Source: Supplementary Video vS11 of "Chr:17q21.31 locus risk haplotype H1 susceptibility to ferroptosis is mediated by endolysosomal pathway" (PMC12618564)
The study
The authors make neurons from iPSCs of healthy donors carrying the H1 or H2 haplotype of the chr:17q21.31 (MAPT) locus. They apply mild chronic oxidative stress by leaving antioxidants out of the medium for weeks, then compare how the neurons respond.

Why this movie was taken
It is one of a set of day-long live/dead recordings of both haplotypes. This one shows line lepk (H1), kept about 5 weeks without antioxidants, on day 9 of NGN2-driven neuronal differentiation. Live cells carry a LIVE/DEAD kit: green is calcein (live cells, filling cell bodies and neurites), orange-red is the dead-cell nuclear dye. Single panel, spinning-disk confocal; the paper describes tiled fields for this set. The printed clock runs from 0 to 22 h 42 min over 21 frames, about 68 min apart if evenly spaced (the methods say 60 min). Scale bar 100 µm.

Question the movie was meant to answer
Over about a day, do the live and dead signals change, and if so when and where in the field?

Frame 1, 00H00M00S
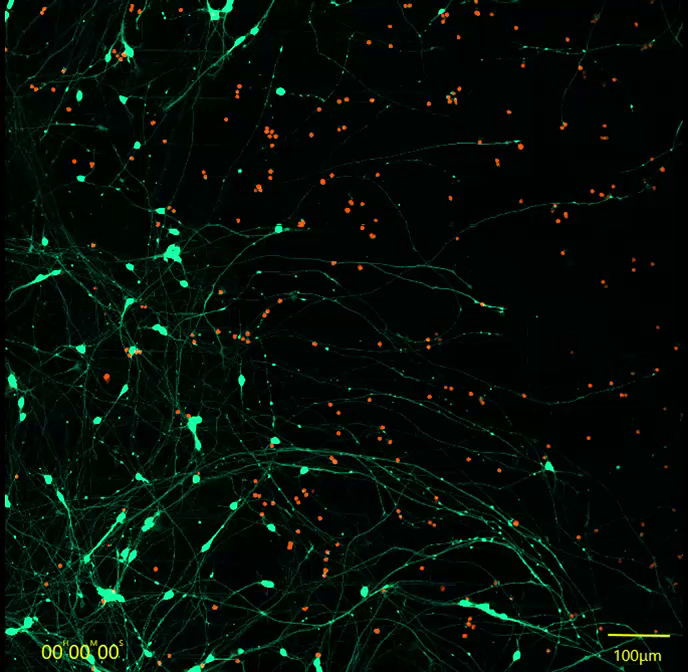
These are young human neurons, made from H1-haplotype iPSCs by forcing expression of NGN2, a transcription factor that drives stem cells directly into a mostly excitatory neuronal fate. By day 9 such cells have normally left the cell cycle, so a neuron that dies is not replaced. Calcein reports two things at once: esterases in a living cytoplasm release the dye, and an intact plasma membrane holds it in. The dead-cell dye reaches DNA only after that membrane fails. Weeks without antioxidants should leave the cells relying more on their own peroxide-clearing systems, and the recording asks whether they keep their membranes and neurites intact for a day.

At the start the culture is already divided. On one side, calcein-filled somata, single or in small clumps, sit in a dense neurite mesh. From there long axons, some bundled into fascicles, reach into territory with few living somata but many dead nuclei. Those nuclei are small and compact, suggesting condensed chromatin, and they were dead before filming began; some may be remnants of plating or differentiation rather than of stress. Many thin neurites carry calcein beads, which could be varicosities, transported cargo or early degeneration; one frame cannot separate these.

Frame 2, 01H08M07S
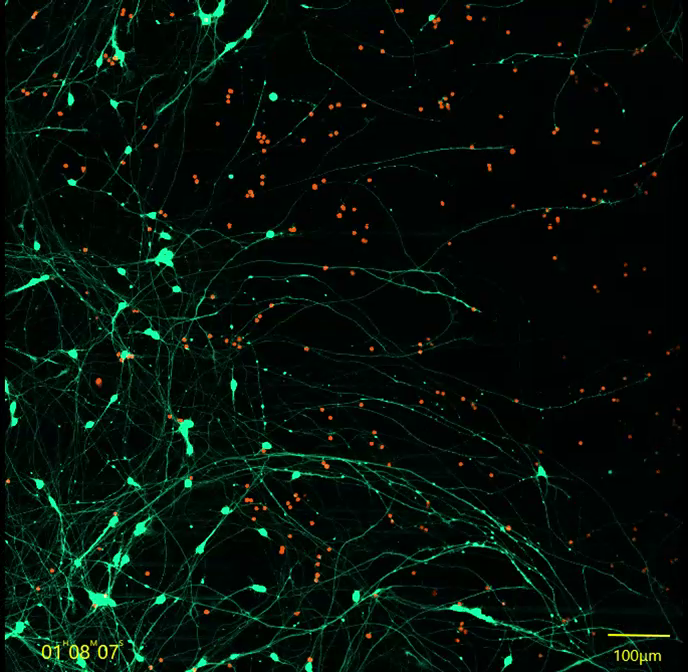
Over this first hour the neurons hold their membranes: every soma I can follow keeps its calcein. The dead nuclei keep the same constellation and are almost all inherited, but two in the mesh are only weakly stained and look fresher than the rest. One sits free among neurites and is already a little brighter than at the start; the other is a new faint spot at the tip of an elongated soma pair. The whole culture shifts together, which is stage drift, not migration.

The activity is in the neurites, and in the sparse territory it is mainly withdrawal. The thin process running up beside the isolated round calcein-filled cell pulls its bright tip back by about 45 µm, two other thin processes in that upper region lose their far ends, and one axon that reached beyond a dead nucleus now ends close to it, a pullback of roughly 25 µm. Neurites as a whole are brighter at this time, probably from further calcein loading, so these losses are retraction rather than lost dye. Growth cones of young neurons do retract and re-extend as their actin and microtubules reorganise, so this is not by itself degeneration, although few processes show clear extension to balance it. The string of beads along one vertical neurite persists without obvious fragmentation, which argues against rapid breakdown there.

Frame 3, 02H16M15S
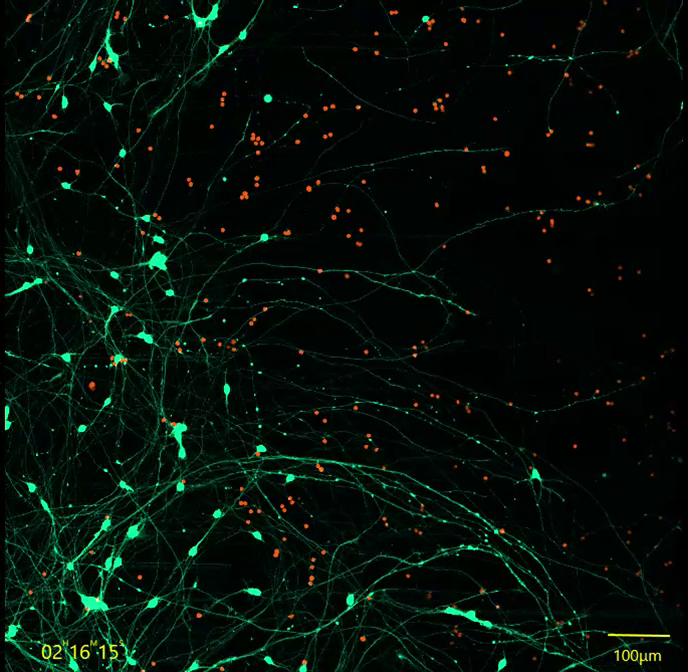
The neurons still keep their membranes: the somata I can follow remain calcein-filled. Nearly all dead nuclei keep their pattern apart from the shared drift, but the two weakly stained nuclei in the mesh are gaining dye, including the one at the tip of the elongated soma pair. A nucleus that fills slowly over hours fits a membrane that has opened only slightly, or a cell that was failing as filming began; the neighbouring somata stay bright.

Individual neurites are changing too. In the upper sparse territory, the thin process beside the isolated round calcein-filled cell withdraws by roughly another 45 µm, so it has kept up about 40 µm per hour for two hours, and its tip stays brightly filled as it goes. A second process there continues to lose its far end. The axon that retracted earlier has roughly held or slightly regained its position, so withdrawal belongs to single processes and is not yet a wave of dieback.

Within the dense mesh, a row of separate calcein beads now lies beside the soma ringed by dead nuclei, and the vertical beaded neurite looks more dotted, with fainter links. My earlier case against breakdown there is therefore weaker. Local cytoskeletal or energy failure could be thinning the shaft between swellings, but a slight focus change could also hide those thin links.

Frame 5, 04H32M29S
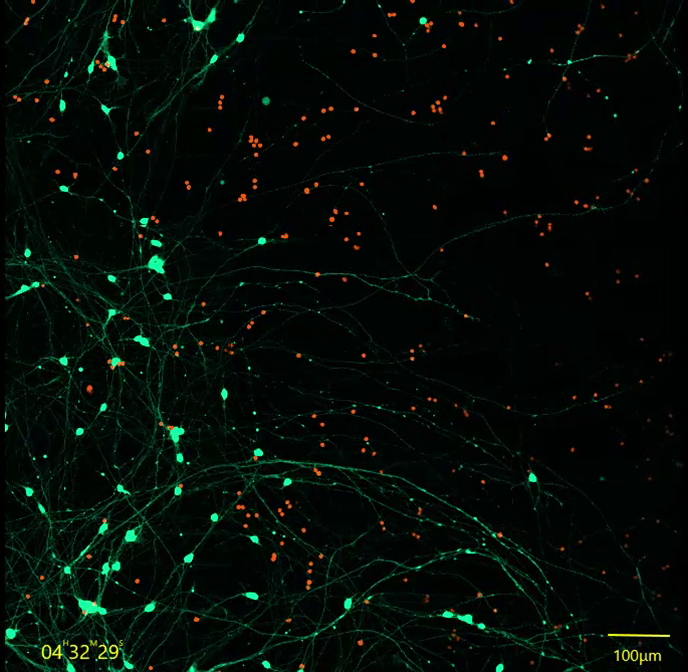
The neurons are losing calcein from their processes while their cell bodies mostly keep it. From about 3.4 h neurites dim across the whole culture, and by 4.5 h the extent of brightly labelled neurite is under half its peak, yet the long axons in the sparse territory still reach about the same endpoints. That argues for dye loss rather than mass retraction: thin processes have a high surface-to-volume ratio, so efflux would empty them first. Bleaching or a focus change could also contribute, and saturated somata could hide a similar loss. The process that withdrew beside the round cell in the first two hours has stopped near where it was, so that shortening was an earlier and separate event.

The isolated round cell in the sparse territory stands out, fading stepwise while most somata stay bright. It gains no dead-cell nuclear signal, so it is probably leaking or exporting dye, or drifting out of focus, but is not demonstrably dead. In the mesh, the two nuclei that were faint in the first hours are now plainly stained, so a few cells have completed membrane failure; the other dead nuclei look unchanged.

Within the mesh, links between beads fade and several beads are lost, compatible with local degeneration.

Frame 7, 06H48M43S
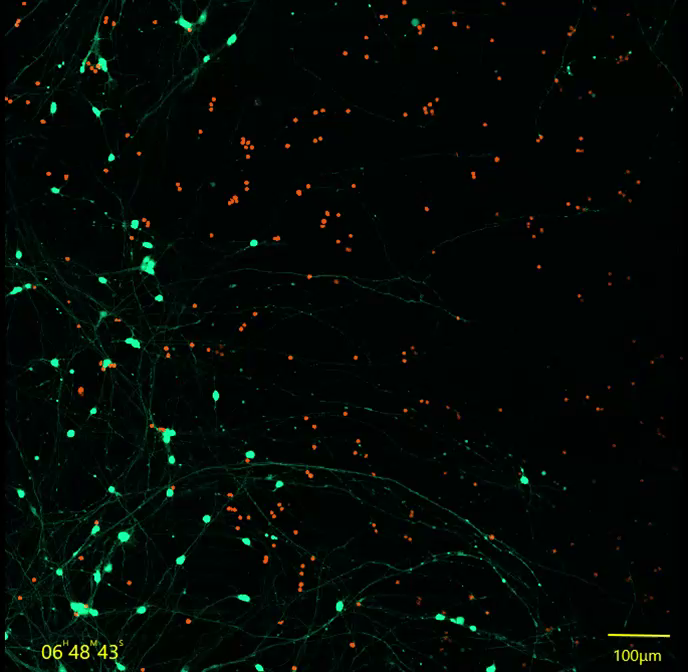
The neurites are now breaking up as well as dimming. Most of the loss falls between about 5.7 and 6.8 h, especially in the sparse territory: one branched arbor loses its long side process and leaves a compact group of calcein beads, and the isolated neuron nearer the fascicles is surrounded by separate beads where it had fine branches. Beads that hold dye while the shaft between them disappears suggest focal swelling and fragmentation, probably from microtubule breakdown or energy failure, although shafts too dim to see could still connect them. The thicker fascicles persist but are fainter. Bleaching alone would not produce this uneven pattern, and the sharp dead nuclei argue against a general loss of focus. I therefore lean less on simple dye loss than before.

Most somata still hold calcein, but a few dim. The fading round cell is reduced to a faint ring without clear dead-cell dye. With no clear new dead nuclei, neurite failure is running ahead of detectable soma death.

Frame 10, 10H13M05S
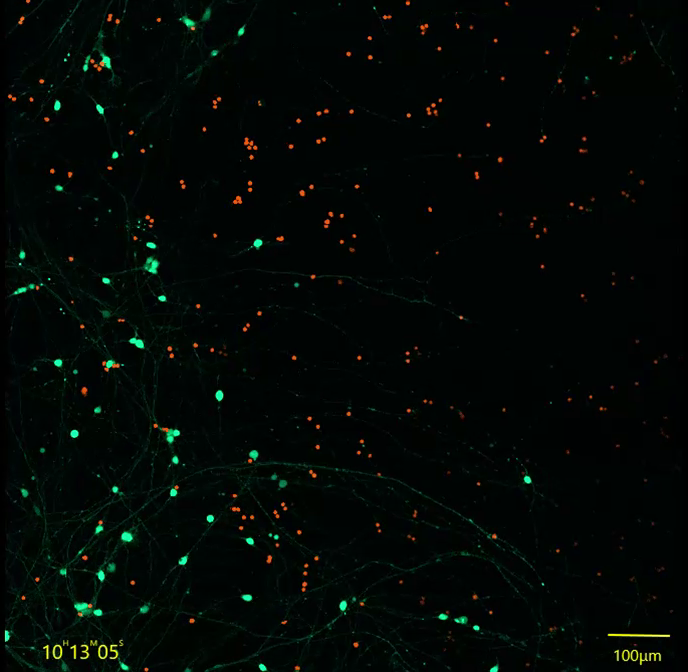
Failure is now reaching the cell bodies, one neuron at a time. One soma beside a cluster of dead nuclei in the dense mesh keeps its calcein until about 9 h, then by 10.2 h is reduced to a few small beads. Such an abrupt loss next to bright neighbours suggests membrane rupture or fragmentation rather than bleaching, though a new dead nucleus there is hard to separate from the old ones. Others decline more slowly: a soma beneath the large fascicle has become dim and rounded, suggesting a leaky membrane or low esterase activity.

The cell earlier reduced to a faint ring now shows a small dead-cell dye signal, so its calcein loss probably did precede membrane failure. A second dim round cell nearby vanishes without clear nuclear dye. Elsewhere the dead nuclei keep their pattern, so confirmed new deaths remain few.

Neurite loss continues: one long axon in the sparse territory has nearly vanished, and most beads around the isolated neuron near the fascicles are lost or faint, although its soma stays bright. The thick fascicles thin but hold their course.

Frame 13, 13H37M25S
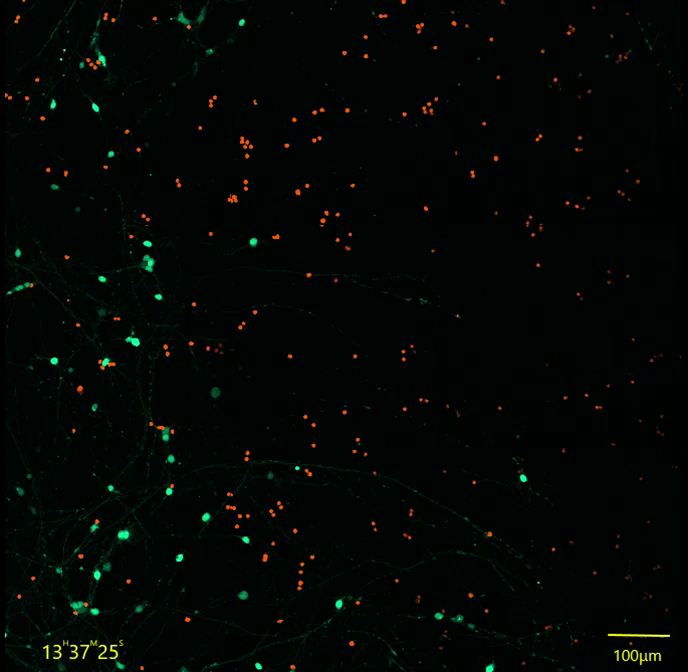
Soma death is now clear, and it follows two courses. In the fast one, neurons lose calcein within a single interval and the dead-cell dye follows. A bright round soma in the mesh empties between 10.2 and 11.4 h, then a dead nucleus appears in its place, faint at about 12.5 h and sharp by 13.6 h. A soma beside the large fascicle and one in the nearby clump do the same, each leaving a new nucleus by about 12.5 h. Living somata are therefore now visibly feeding the dead population. Sudden loss of calcein fits membrane rupture, and the lag may be the time the dye needs to reach and stain DNA.

In the slow course, the isolated oval soma rounds, enlarges and dims stepwise over three hours without nuclear staining, and another below the fascicle does likewise. This looks like swelling from failing ion pumps, a guess this movie cannot test.

Axons and fascicles keep thinning, yet many somata remain bright, so bleaching cannot explain such cell-by-cell loss.

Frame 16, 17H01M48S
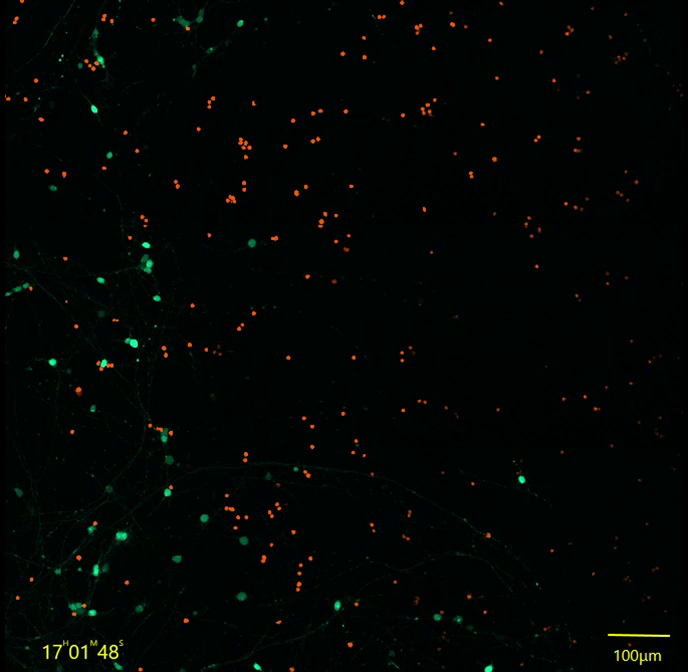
The slow, swelling route has become the main course of decline. One after another, neurons below the large fascicle lose their tapered outlines, round up, enlarge and dim: two between about 14.8 and 15.9 h, another by 17.0 h. A soma isolated in the sparse territory rounds and dims too. One of the neurons below the fascicle widens from about 10 to 13 µm between 13.6 and 17.0 h, which would double its volume, while its calcein falls at least 2.7-fold, so dilution by water entry could explain much of this early dimming without a leak.

Swelling can nevertheless end in rupture. The large oval soma that swelled earlier nearly vanishes by 15.9 h and shows a trace of nuclear dye at 17.0 h. The cell below the fascicle that rounded and emptied by about 12.5 h does the same, gaining a faint dead nucleus some four hours after its calcein went.

Sudden loss also continues: a bright soma in the upper dense region empties by 14.8 h without a clear new nucleus, but a dim remnant stays in its place, so it has probably lost its contents rather than detached.

The long sparse-territory axons have almost vanished, while the main fascicle persists faintly. Lipid peroxidation and ion-pump failure could cause this swelling, as in ferroptosis elsewhere, but cumulative phototoxicity could too.

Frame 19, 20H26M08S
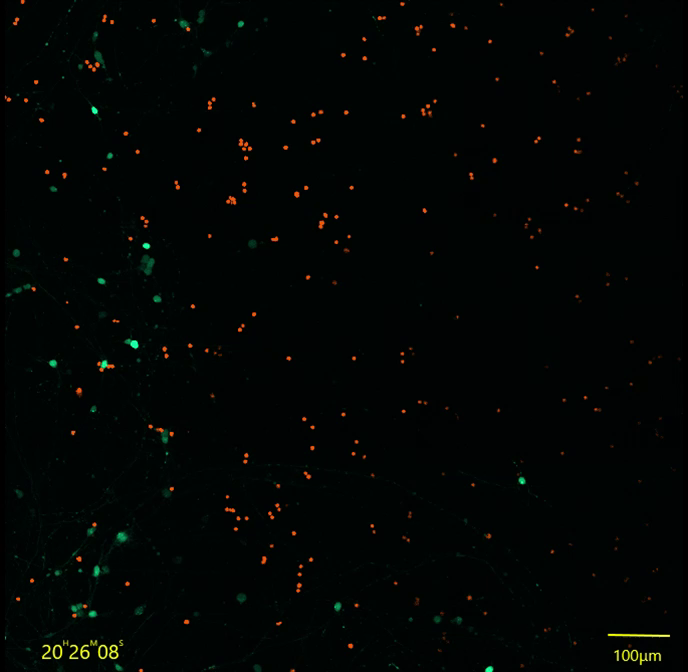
The swollen neurons are now emptying. Of the group below the large fascicle, one holds its calcein until about 18.2 h, then is almost gone by 19.3 h; a second stays visible to 19.3 h and is almost gone by 20.4 h, a third fades more gradually, and a fourth is still dimming. More neurons enter this course: a soma at the fascicle's bend enlarges and dims, as do members of the nearby mesh clump.

None of these newly emptied cells yet has a dead nucleus in its place. Two earlier ones show why that need not mean survival: at the large oval soma, and at the cell below the fascicle that emptied about eight hours ago, the trace of nuclear dye has grown into a definite small nucleus. This strengthens the case that swelling can end in membrane failure, perhaps by small leaks first, since calcein is lost well before DNA stains. In ferroptotic macrophages and fibroblasts, too, swelling comes first, then small membrane lesions, then rupture (PMC10987646), though nothing here shows that pathway. The dead-cell count therefore lags behind the damage.

The main fascicle is reduced to a faint, broken trace. A minority of somata stay bright, including the isolated neuron near the fascicles, so decline remains uneven between cells.

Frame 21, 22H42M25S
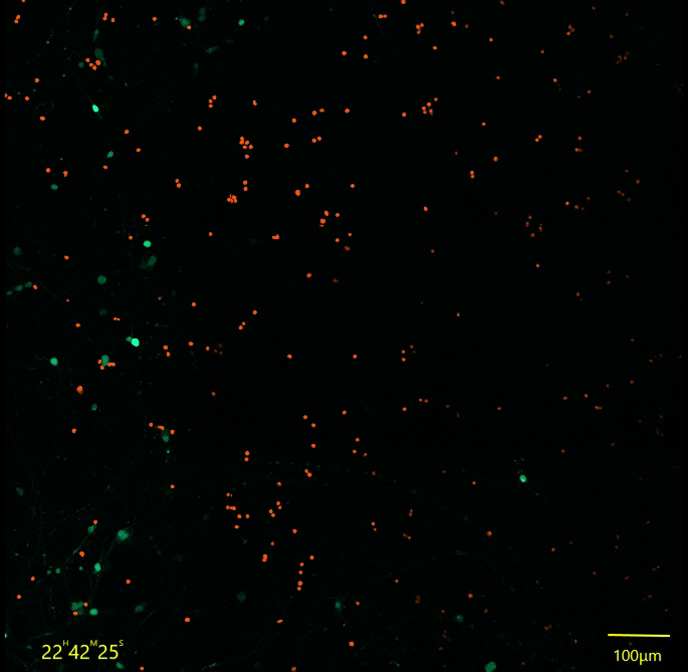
Neurons are still dying one at a time as filming ends, and one joins the two courses. A soma below the mesh clump has been dimming gradually since about 14.8 h and has lately rounded and widened, but still holds calcein at about 21.6 h; by 22.7 h it is empty and a faint dead nucleus sits in its place. Its final dye loss and DNA staining fall within one interval, so a slowly failing cell can end with its membrane opening widely, unlike the hours-long lag in the large oval soma. One of the swollen cells below the fascicle, empty since about 20.4 h, now shows a trace of nuclear dye as well, so another emptied cell proves to have lost its membrane.

Swelling also reaches neurons that were compact and bright. The soma ringed by dead nuclei, another in the mesh and one at the lower edge all enlarge and dim, as expected if water entry dilutes calcein. Others empty without a dead nucleus so far: the isolated swollen soma in the sparse territory, some clump members and the soma at the bend of the fascicle, whose axons are now barely traceable.

A few somata remain bright, so vulnerability differs between cells. This recording alone cannot separate chronic oxidative stress from imaging or dye toxicity, nor show an H1 effect.

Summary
Calcein reports neurons with active esterases and sealed membranes; the dead-cell dye reports nuclei whose cell membrane has failed. At 0 h, H1 neurons in a dense neurite mesh send long axons into territory already strewn with dead nuclei. For about 2 h, somata hold calcein while several single neurites withdraw, one at about 40 µm per hour. From about 3.4 h neurites lose calcein, and by 5.7–6.8 h many leave separate beads, suggesting fragmentation while most somata remain filled. One isolated round cell empties by 5.7 h; from about 9 h other somata follow one by one. Some empty within an interval, and several of these leave dead nuclei by 12.5–13.6 h. Others round up, enlarge and dim; this slower course dominates by 17 h, and nuclear dye, where it appears, often follows hours later. Clearly filled somata or clumps fall from about 50 in the first 9 h to 31 at 13.6 h, 20 at 17 h and 9 at 22.7 h. Fascicles outlast single axons but are barely traceable at the end. The sequence fits neurite failure followed by loss of volume control and membrane integrity, though its cause is not shown.

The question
Yes, both signals change, but very unequally. The live signal falls first in neurites across the culture (from 3.4 h, marked by 6.8 h), then cell by cell in somata, mainly in the dense mesh and below the large fascicle, from about 9 h to 22.7 h. The dead signal is mostly inherited, especially in the sparse territory, where its pattern persists. About ten nuclei are added to roughly 190: two in the mesh that stain slowly over the first 4.5 h, the isolated round cell by about 9 h, three former bright somata by 12.5–13.6 h, and four cells that had swollen or dimmed, from 17 h to the end. The movie answers when and where clearly for calcein, but only partly for death: dye loss, bleaching and focus affect calcein, and nuclear staining lags. It cannot assign the decline to oxidative stress or haplotype. Companion recordings of other antioxidant-deprived lines show a similar decline, in another H1 line with a doubling of dead nuclei and in an H2 line, three days older, more slowly; the ones I compared include no antioxidant-fed live/dead control.

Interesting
Neurites fail hours before somata. Beads remain after shafts vanish at 6.8 h, which could mean local axon degeneration: in injured mouse sensory axons, where SARM1 drives the process, axons thin and swell before they fragment (PMC8612704). I am fairly sure of the order, less of the fragmentation. A membrane-targeted fluorescent protein, tubulin staining and SARM1 inhibition would test it.

Many somata swell before emptying. At two of them nuclear dye first shows one to four hours after calcein has gone, while another stains within the interval in which it empties. This could mean ion-pump failure or ferroptosis, with small leaks preceding rupture. The swelling is convincing, the mechanism a guess. ATP and lipid-peroxidation sensors, with ferrostatin-1 or osmotic protection, would help. Antioxidants can reduce light damage in dividing human cells (PMC10620154), so antioxidant-free neurons might be unusually sensitive to the imaging itself; unilluminated, undyed and antioxidant-fed controls would separate this.

A few somata resist. The isolated neuron near the fascicles loses its fine branches yet is still bright at 22.7 h, so neurite loss need not quickly kill the soma. The survival is clear, the reason unknown; glutathione or peroxide reporters followed by longer tracking could show whether redox capacity predicts it.

